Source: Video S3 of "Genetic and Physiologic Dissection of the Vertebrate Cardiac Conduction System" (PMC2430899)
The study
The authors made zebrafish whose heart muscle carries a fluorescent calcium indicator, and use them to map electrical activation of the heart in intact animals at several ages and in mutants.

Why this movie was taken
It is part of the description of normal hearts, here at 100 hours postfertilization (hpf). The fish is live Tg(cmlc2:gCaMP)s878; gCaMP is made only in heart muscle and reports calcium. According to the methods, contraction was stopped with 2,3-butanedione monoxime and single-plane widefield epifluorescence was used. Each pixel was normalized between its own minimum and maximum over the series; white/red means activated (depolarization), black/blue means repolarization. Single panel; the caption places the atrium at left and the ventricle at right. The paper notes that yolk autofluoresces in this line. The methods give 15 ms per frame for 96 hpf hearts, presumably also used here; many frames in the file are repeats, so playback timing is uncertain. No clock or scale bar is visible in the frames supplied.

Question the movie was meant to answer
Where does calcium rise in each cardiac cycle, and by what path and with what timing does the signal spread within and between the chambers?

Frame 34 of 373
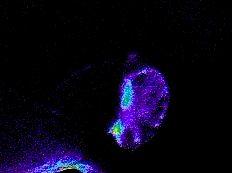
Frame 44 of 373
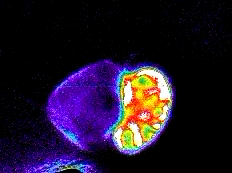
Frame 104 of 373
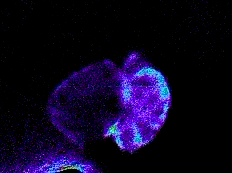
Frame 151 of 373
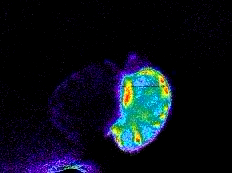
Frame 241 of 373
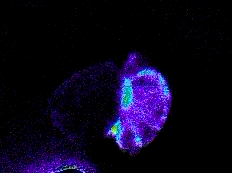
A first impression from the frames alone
A faint thin bridge links the AV strip to the first ventricular patch, while nearer ventricular lobe muscle stays dark. Seen: at frames 32 and 201, with the ventricle almost empty, a narrow faint streak lies along the atrium-facing wall from the top of the strip toward the first patch. By 34 and 339 the patch is strong, but the yolk-side lobe next to the strip is still dark. The summary described only dim tissue in this gap. Inference: the impulse may run through a thin muscular connection on the inner curvature and bypass adjacent muscle. Because the streak is dim, it could also be out-of-focus AV-ring muscle or leftover signal from the last beat.

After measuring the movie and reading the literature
Heartbeat enters the ventricle at one early patch
In one four-day-old zebrafish heart, in all eight heartbeats filmed, the calcium signal creeps along a thin strip at the valve canal and reaches one patch of the atrium-facing ventricular wall about 10 milliseconds before the muscle that looks closest to the strip, which fires with the rest of the ventricle.

A heartbeat must cross the slow atrioventricular canal before the ventricle fires. In this 100 hpf zebrafish heart the first reader saw a faint streak joining the bright canal strip to the first ventricular patch, while a lobe beside the strip stayed dark. No depth-resolved, voltage or cutting test is available, and there is only one fish at this age, so mechanism is untested.

The movie holds 150 distinct images and eight ventricular upstrokes. The firm result is the order of muscle: the patch precedes the lobe in 8 of 8 beats by 6-10 ms, whichever threshold or colour scale is used. It also precedes the ventricular centre in 8 of 8. Before that, the strip's front creeps towards the patch and away from the lobe.

The streak is real but weaker. In the emptiest beat it goes from zero to a faint signal one image before the ventricle lights, and blur of its two ends cannot supply its brightness in a simple simulation. Gap signal steps up before onset in 7 of 8 beats while surrounding muscle falls, but it is net positive over two images in only 5 of 8. It stands out from both sides clearly in only 3 of 8; in the others residual signal hides it or leaves it marginal. Whether gap precedes patch changes with threshold, so passage through the streak is not shown.

One result narrows the 'bypass' idea. The lobe is not late compared with the rest of the ventricle; it fires with the centre and slightly before the outer curvature. What is special is the early patch. In single-plane widefield the lobe may only appear adjacent to the strip.

These lags are below one 15 ms image, and that interval is taken from Methods. Raw-channel minimum times do not resolve patch from lobe.

At 48 hpf the ventricle also starts at one side of the ring, through a wedge touching it and without a gap.

The paper's text places the first ventricular calcium along trabeculae, with base and inner curvature later. Figure 4A nevertheless pictures the strip lengthening and then a bright atrium-facing patch; Figures 2, 3, 5, 6, 7 and S1 do not address it. The nearest known work infers dorsal basal entry from a slow canal in adult ectotherms, including zebrafish. What remains new is modest: a patch-first order, about 10 ms ahead, in one 100 hpf heart.

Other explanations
1. Projection overlap: strip and lobe at different depths, so the lobe only looks adjacent. For: single-plane widefield; lobe fires with the rest of the ventricle. Against: nothing in the data. About 0.45; keeps the early patch, removes the bypass.
2. The streak is the end of the AV ring or out-of-focus ring muscle joined to the patch. For: continuous front along strip into gap; ring touches the first wedge at 48 hpf. Against: at u81 the patch is brighter than the mid gap. About 0.35; overlaps with rival 1.
3. Blur or scatter from tip and patch. For: dim; gap/patch order unstable. Against: simulated blur up to 3 px gives at most 0.015 against 0.048-0.053; broad widefield haze is not modelled. About 0.1.
4. Leftover signal. Against: rises from zero at u80 to u81. For: fell in 1/8 beats and net positive in only 5/8 over two frames. About 0.03 for quiet beats.
5. Colour-scale artefact. Patch-before-lobe survives three scales. About 0.03.
6. Motion: not separately excluded; contraction blocked, shifts manually corrected. About 0.03.

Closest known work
Nearest: PMC3439475 (opened). Adult zebrafish, frog, lizard: slow AV canal muscle continuous with both chambers, base-to-apex ventricular activation, dorsal base inferred earlier than ventral base. Same: localised basal entry. Differs: adult hearts, entry inferred from two surface views. Left as new: a patch-first order in a 100 hpf heart, about 10 ms ahead, in one fish.
PMC6331446 (opened): embryonic mouse; one AV connection becomes dominant and trabecular geometry guides spread. Other species.
PMC5747520 (passages): zebrafish cell-level calcium maps to 52 hpf, slow AVC; no single entry site in passages read.
PMC4161048 (passages): voltage/calcium maps, slow AV canal then fast ventricle; no entry site in passages read.
PMC8558220 (passages): AVC transcriptome, atrial maps; not this.

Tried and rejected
Specially delayed lobe: rejected; it fires with ventricular centre and slightly before outer curvature. Gap before patch: unstable across thresholds. Pure decay: rejected for most beats. Local blur: disfavoured in one beat. Minimum-time proxies from raw colour channels: noisy, with ties, and they do not confirm patch-before-lobe. Strip base gave no usable onset. First timing script failed.

